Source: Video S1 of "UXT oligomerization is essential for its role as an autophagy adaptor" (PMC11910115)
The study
The authors examine how the assembly state of UXT, a prefoldin-like protein that binds the autophagy receptor p62, relates to its handling of misfolded proteins.

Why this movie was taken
To follow SOD1(A4V), an aggregation-prone mutant protein, over time in single living HEK293T cells. Cells were co-transfected with SOD1(A4V)-GFP and an mCherry construct, then given 1 µM MG132 (proteasome inhibitor) after a 1-h transfection. Four rows, one condition each, label at the bottom of the row: mCherry alone (control); mCherry-UXT WT; mCherry-UXT(C′A4), with alanines replacing the FFLE motif in the C-terminal β hairpin; mCherry-UXT(C′A4)-hub, the same mutant fused to the self-assembling CaMKII hub domain. Three greyscale columns: mCherry (control protein or UXT variant), A4V (SOD1(A4V)-GFP), Aggregate (white = regions classed as aggregate by MATLAB code; otherwise black). Fluorescence imaging every 15 min for 30 h in total; the file has 108 frames, so exact start and end times are uncertain. No clock or scale bar is seen in the frames supplied.

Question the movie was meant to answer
How does the SOD1(A4V) distribution change over time in each condition, and do the conditions differ?

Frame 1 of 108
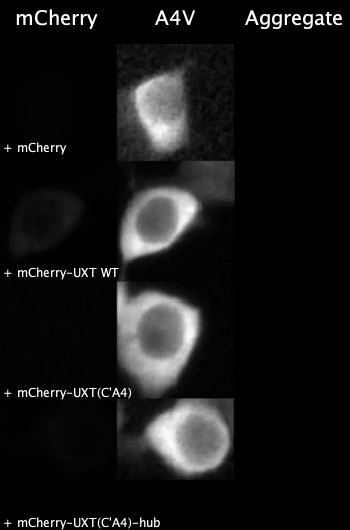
Each HEK293T cell is still holding its SOD1(A4V) in a dispersed state, before any detectable aggregation. The A4V mutation destabilises the SOD1 dimer, and in other work the misfolded protein is ubiquitinated and cleared largely by the proteasome. MG132 closes that route, so newly made SOD1(A4V) should build up, and cells typically gather such protein into inclusions, often beside the nucleus. There p62 can bind ubiquitinated cargo and link it to autophagy. UXT binds p62. The FFLE mutant and its hub fusion probably test whether UXT must self-assemble to act, with the hub supplying multimerisation by another means.

In all four cells SOD1(A4V)-GFP fills the cytoplasm smoothly and is weaker in the nucleus, with no compact foci, and the aggregate maps are empty. The brighter cytoplasm at one side of the nucleus in the control cell is probably thicker cell body, since it is broad and unclassified. The mCherry proteins have barely accumulated: UXT WT is faintly visible, mainly in the cytoplasm, the hub fusion is at most a trace, and the other two are undetectable at this display scaling. The cells therefore start alike in SOD1(A4V) distribution, but UXT dose is not yet matched.

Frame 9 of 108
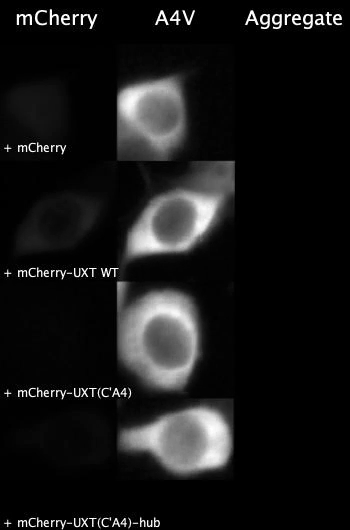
All four cells are still in the lag before aggregation. SOD1(A4V) remains dispersed after about two hours, with no compact foci and empty aggregate maps. Misfolded SOD1(A4V) is probably accumulating behind the blocked proteasome while still below the level needed to nucleate or collect into inclusions. The control cell fits this: its SOD1(A4V)-GFP now stands well clear of a background that was noisy before, as expected if the signal rose and the display was rescaled. That rescaling prevents a direct comparison of amounts.

The control cell's brighter cytoplasm has shifted to another side of the nucleus as the cell changed shape, supporting thicker cell body rather than a fixed deposit. The UXT WT cell stretches into a spindle and the hub cell extends a broad process, so these cells remain motile under MG132.

Free mCherry becomes faintly detectable throughout the control cell, without the nuclear depletion seen for UXT WT. The hub fusion stays barely visible and UXT(C′A4) undetectable, so UXT effects cannot yet be compared.

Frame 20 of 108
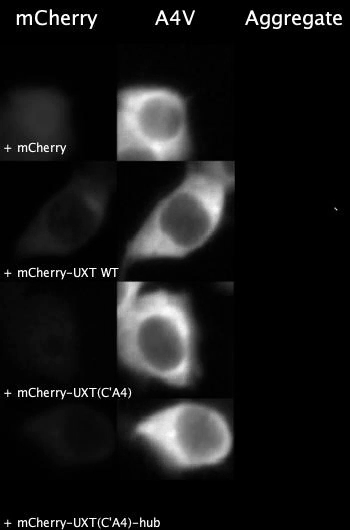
The UXT WT cell may be starting to gather SOD1(A4V) beside its nucleus, nearly five hours in. Its SOD1(A4V)-GFP is brightest in a cytoplasmic patch against the nucleus, where the classifier marks a tiny region. UXT WT is also slightly enriched near there, which would fit co-recruitment, perhaps through p62. Thicker cytoplasm would brighten both proteins too, however, and the mark appeared only recently and has already shrunk, so this is a candidate focus rather than an established aggregate.

The other three cells remain unclassified. Small bright points near the hub cell's nucleus are too faint to call inclusions, and broad perinuclear brightening in the UXT(C′A4) cell could be thickness. The hub cell has pulled in its long process to a short taper, so it still remodels its shape.

Free mCherry now clearly fills cytoplasm and nucleus. UXT(C′A4) has become just detectable and the hub fusion remains faint, so UXT dose is still unmatched.

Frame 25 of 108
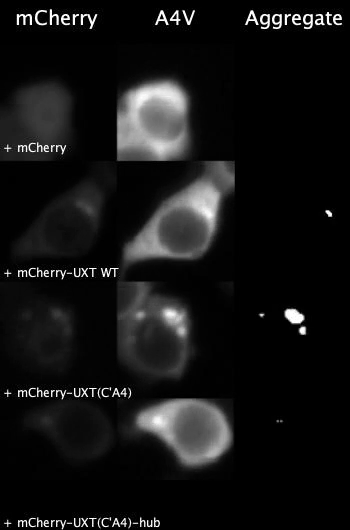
The UXT(C′A4) cell has crossed from lag into rapid aggregation. In little more than an hour, its SOD1(A4V) gathers from smooth cytoplasm into perinuclear foci: small ones appear first along one side of the nucleus, then a dominant cluster enlarges, with a separate focus farther around. Growth probably combines capture of soluble protein with coalescence of small aggregates, possibly helped by dynein transport. The dimmer cytoplasm fits depletion, but a neighbouring cell dims too, so rescaling contributes. The broad brightening I thought could be thickness lay where the foci arose and may have been early accumulation.

UXT(C′A4) brightens in the same foci, suggesting that losing FFLE does not abolish recruitment, barring GFP bleed-through.

The hub cell now concentrates SOD1(A4V) and some hub fusion at the base of its process, only just classified. The UXT WT cell keeps a juxtanuclear UXT streak, strengthening the candidate focus, though its classification still flickers. The control stays dispersed. Single cells with unmatched doses cannot rank the variants.

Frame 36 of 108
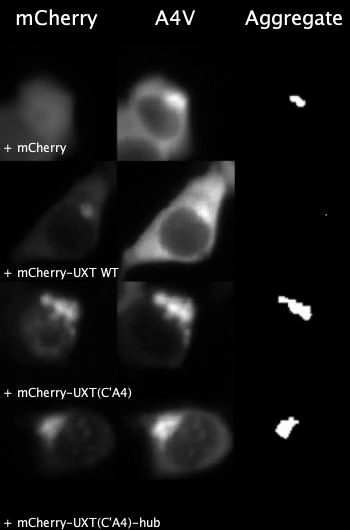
Three cells now carry a SOD1(A4V) inclusion beside the nucleus, while the UXT WT cell keeps most of its SOD1(A4V) dispersed. In the UXT(C′A4) cell, separate foci join over one to two hours into one irregular mass, which then changes shape more than size, so coalescence probably dominates. In the hub cell, the focus enlarges quickly, then spreads against a flattened side of the nucleus. Its peak climbs from about 2.5 to 5 times the rest of the cell, consistent with capture of soluble protein, although SOD1(A4V) brightness is scaled to each frame's peak. Fine specks holding both SOD1(A4V) and hub fusion also appear over this nucleus, probably small aggregates not yet gathered in. The control cell starts last, with a perinuclear bright spot that strengthens over roughly an hour before it is classified.

UXT(C′A4) and the hub fusion concentrate in their inclusions, whereas free mCherry stays diffuse around the control's. UXT(C′A4) also rings the nucleus where SOD1(A4V) is faint, so bleed-through alone looks unlikely. UXT WT condenses into a compact juxtanuclear body, but SOD1(A4V) there is only mildly enriched and its classified area stays tiny and flickers. My candidate focus is therefore better described as a UXT-rich body, perhaps containing p62, than a growing SOD1 aggregate.

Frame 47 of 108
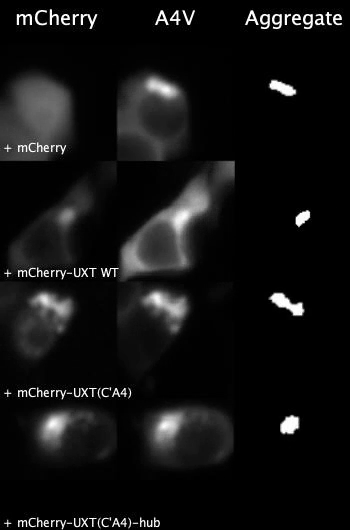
Aggregation now separates the cells by how much soluble SOD1(A4V) they keep. In the control cell, the inclusion lengthens along the nuclear edge and about doubles in classified area within the first 75 minutes or so, then grows more slowly. The surrounding cytoplasm dims relative to the inclusion and also falls below a neighbouring cell that was no brighter before, which uniform rescaling would not produce. That fits capture of the soluble pool followed by slower supply. Free mCherry still ignores it. The UXT(C′A4) inclusion is past net growth, staying irregular and shifting shape as its cell narrows. The hub inclusion no longer spreads but still gains contrast, its peak reaching about seven times the rest of the cell, and the specks over that nucleus gather into a strand joined to it, so coalescence contributes here too.

The UXT WT cell retains bright dispersed SOD1(A4V), but a rounded SOD1(A4V) focus now sharpens within its UXT-rich body, so I understated SOD1 recruitment there. Its classified area flickers, then jumps as the cell abruptly pulls in one side, indenting the nucleus and leaving a narrow waist at the focus. Crowding by contraction could explain part of that jump, so it does not prove rapid aggregation.

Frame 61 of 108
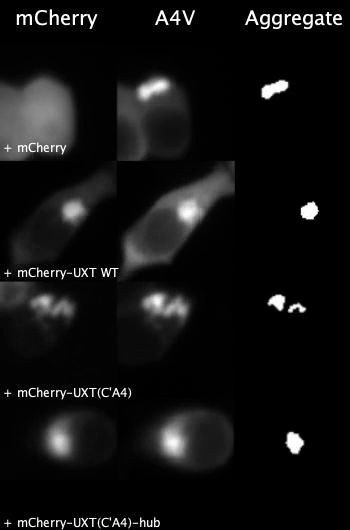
The UXT WT cell has now formed a true SOD1(A4V) inclusion, the last of the four. When the cell re-expands and loses its waist, the classified area shrinks only slightly, so contraction explains little of the earlier jump. The focus then more than doubles in area over about an hour and stays large and rounded through later shape changes, with about twice the SOD1(A4V) signal of the cytoplasm beside it. My description at frame 36 of a UXT-rich body rather than a growing aggregate was therefore only a stage. UXT WT concentrates in the same body, having condensed there first, so it may help gather SOD1(A4V), perhaps with p62. Much SOD1(A4V) still stays dispersed.

The control inclusion enlarges modestly and swings around the nuclear edge as its cytoplasm dims further, still without free mCherry enrichment. The UXT(C′A4) inclusion becomes more lobed and its classified area splits and shrinks; dim material still links the lobes, so this suggests rearrangement rather than clearance. UXT(C′A4) itself fades, most of all around the nucleus, where its ring is nearly lost. The hub inclusion loses its side strand, which probably merged or left focus, then rounds up beside the nucleus from a crescent without clear net growth, probably by compaction, although its blurred edge could reflect defocus.

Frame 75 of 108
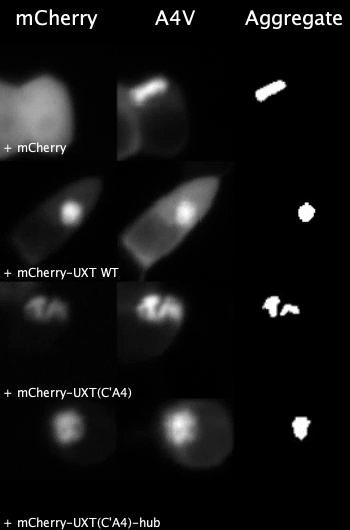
The inclusions now mostly rearrange rather than grow, and they respond differently when their cells change shape. The UXT WT cell withdraws its broad process within about 45 minutes, leaving a thin, fibre-like trailing end. Its SOD1(A4V)/UXT inclusion stays compact and nearly round throughout, with classified area that only fluctuates, while much SOD1(A4V) remains dispersed. A cohesive, perhaps condensate-like body would behave this way, though shape alone cannot show fluidity.

The UXT(C′A4) inclusion keeps its folded lobes for hours without relaxing into a sphere, suggesting a stiffer network or tethered clumps. The control inclusion stays rod-like, merely straightening, still without free mCherry enrichment.

The hub inclusion flattens back into a crescent against the nucleus, then gathers into a lumpy mass as the cell loses its process and rounds up. My earlier compaction reading was therefore too strong: deformation or changing orientation explains this reversal better. Matching lumps in both channels suggest clustered subunits containing SOD1(A4V) and hub fusion, perhaps revealed by sharper focus.

Both UXT variants lose about a fifth or more of their signal here while the SOD1(A4V) inclusions persist, whereas UXT WT strengthens in its body and free mCherry keeps rising. Faster loss or lower synthesis of the variants would explain this better than bleaching alone.

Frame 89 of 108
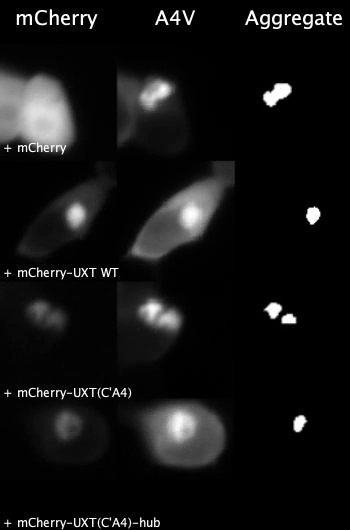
The hub cell is shifting the balance between its inclusion and dispersed SOD1(A4V), the first clear sign here of an inclusion giving ground. Over this roughly 3.5-hour interval, and mostly in its later half, the SOD1(A4V) peak falls from about seven to under four times the rest of the cell, and the classified area drops. The brightest point is scaled to the same level in every frame, so the brightening cytoplasm shows a loss of contrast, not a measured release. The hub fusion dims in the inclusion and by about a quarter across the whole cell, while its faint dispersed signal hardly changes, so it is being lost overall rather than simply redistributed. Disassembly, perhaps with autophagic removal, is possible; so are new SOD1(A4V) synthesis and a change in focus or cell thickness. The lumps also give way to a ring with a dim centre, clearest for the hub fusion, probably subunits arranged around a core.

The control rod bends into a looped, two-lobed body without free mCherry enrichment, so it too can remodel. The UXT(C′A4) lobes persist with little change. The UXT WT cell withdraws its trailing fibre, and its inclusion stays compact, but the classified area dips and only partly recovers as SOD1(A4V) contrast against the nearby cytoplasm begins to fall.

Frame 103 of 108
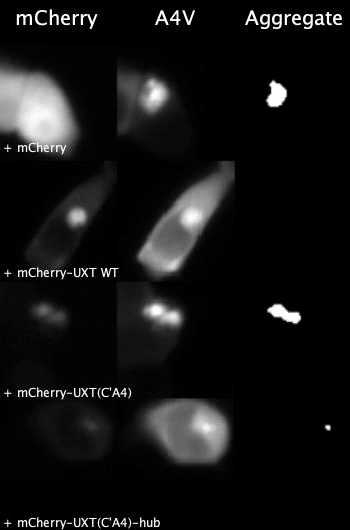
The hub cell has given up most of its compact SOD1(A4V) inclusion, strengthening the earlier sign of loss. As the cell puts out a process again, the inclusion shifts across to the far side of the nucleus, and over about two hours its ring flattens into a bar there. Within about another hour the bar breaks down to a diffuse patch, and the classified area falls to a dot. Hub fusion halves there too, without a matching rise in its dispersed signal. Release of SOD1(A4V) into the cytoplasm, with loss or degradation of the hub fusion, would explain this, though rotation or defocus could contribute. The ring may have been a flattened body seen face-on, so my subunits-around-a-core reading is less secure.

The UXT WT cell's classified area shrinks and begins to flicker off, but its SOD1(A4V)/UXT body persists, somewhat smaller and rounder. In related work from this field the classifier marked pixels over three standard deviations above the cell mean (PMC8007730), so a similar rule would erase a low-contrast body. The contrast loss is itself partly real: SOD1(A4V) enrichment over nearby cytoplasm falls, while UXT stays about four times enriched, which defocus would not do. Modest release or new dispersed synthesis would fit.

The control inclusion folds into one compact mass for about an hour, then starts to reopen, still without free mCherry enrichment. The UXT(C′A4) lobes persist and are again classified as joined, supporting rearrangement over clearance.

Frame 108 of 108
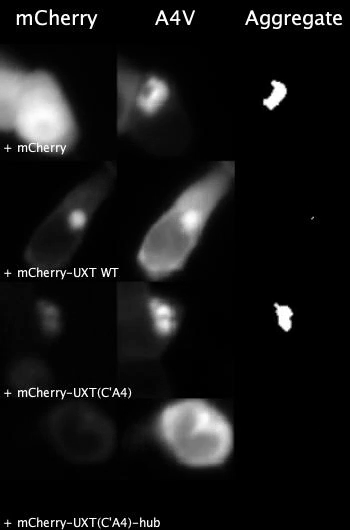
The hub cell finishes losing its compact SOD1(A4V) inclusion. Its last focus weakens over the first half hour or so, then merges into the cytoplasm filling a deep nuclear notch, and classification ends. The peak is now only about twice the rest of the cell, as expected for cytoplasm against nucleus without any inclusion. Hub fusion no longer concentrates there either. Loss of contrast in both channels favours disassembly, perhaps with some degradation, over rotation alone; the bright cytoplasm is not separate evidence, because display is scaled to the brightest point. The cell also retracts its taper and rounds up, so thickening could mask a small remnant.

The UXT(C′A4) lobes swing around within about 15 minutes but stay joined, behaving as one cohesive mass. The control inclusion shifts between a closed and a looped form, so its compact form was not stable. The UXT WT body persists while classification flickers back as dots. Its UXT enrichment holds, but its SOD1(A4V) enrichment is well below its mid-movie level, so the empty map overstates a partial, real loss of contrast.

The control and UXT(C′A4) cells thus end with SOD1(A4V) mostly in inclusions, whereas the UXT WT and hub cells keep much dispersed. The hub may restore function through multimerisation, but single cells with unmatched doses cannot establish that.

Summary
Proteasome-blocked cells accumulate misfolded SOD1(A4V), which either stays dispersed or collects into inclusions beside the nucleus, where p62 could link it to autophagy. All four cells begin with dispersed SOD1(A4V). Assuming imaging starts at frame 1, the UXT(C′A4) cell aggregates from about 5 h as several foci join into one lobed mass. The hub cell follows at about 6.5 h and also gathers small specks into its inclusion. The control cell gains an inclusion by about 9 h that takes up much of its visible SOD1(A4V), leaving its cytoplasm dimmer than a neighbour's.

In the UXT WT cell, UXT condenses first, a clear SOD1(A4V) inclusion follows by about 13 h, and much SOD1(A4V) stays dispersed. UXT WT and both variants concentrate with SOD1(A4V) in inclusions, but free mCherry does not. The control and UXT(C′A4) inclusions later change shape but persist. The hub cell loses its compact inclusion between about 19 and 27 h, and the UXT WT body loses part of its SOD1(A4V) enrichment. SOD1(A4V) display is scaled to each frame's brightest point, so brighter cytoplasm does not by itself show release, and degradation remains possible.

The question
The movie answers partly. It shows clearly how each cell's SOD1(A4V) distribution changes: dispersed everywhere (frame 1), early foci with UXT(C′A4) (25), then inclusions in all cells (47–61). By the end (89–108), the control and UXT(C′A4) inclusions dominate their cells, UXT WT keeps a compact body amid dispersed SOD1(A4V), and the hub cell has no classified aggregate.

These cells therefore differ, and the pattern fits a need for UXT multimerisation. One cell per condition, with unmatched UXT dose and unknown SOD1(A4V) dose, cannot show that the conditions differ. The nearly empty UXT WT map near the end exaggerates the change, because its body remains visible, but the falling SOD1(A4V) contrast behind it is real.

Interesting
1. UXT WT condenses before SOD1(A4V) clearly concentrates there, and the body stays round while the cell deforms. Late on, SOD1(A4V) enrichment in it falls while UXT enrichment holds, so cargo may leave a lasting UXT/p62 condensate, or new dispersed SOD1(A4V) may dilute the contrast. Other work found that SOD1(A4V) aggregates need p62 in HeLa cells (PMC8007730). The order is fairly secure in this cell, the mechanism is not. Endogenous p62 labelling, photobleaching and p62 knockout would test it.

2. The hub cell's inclusion is lost despite its earlier growth. In other work, growing SOD1(A4V) aggregates quickly disappeared in UXT-expressing HEK293T cells unless bafilomycin blocked autophagy (PMC8007730). Hub assemblies may do the same, or keep SOD1(A4V) reversible. I am moderately sure of the loss, though a small remnant could be hidden, and unsure of the cause. Photoconvertible SOD1(A4V), three-dimensional imaging and bafilomycin would separate release from autophagic degradation.

3. Both UXT variants fall about threefold across their whole cells from a peak near frames 41–47, while UXT WT drops only modestly and free mCherry keeps rising in the control cell. UXT(C′A4) fades in the inclusion and cytoplasm alike, yet its SOD1(A4V) inclusion persists; hub fusion starts fading hours before its inclusion weakens. The variants may be turned over faster, or made less, without this deciding the fate of the cargo. My confidence in the fading is fair, in its cause low, since bleaching and expression differences could contribute. Pulse-labelled UXT and many dose-matched cells would test it.

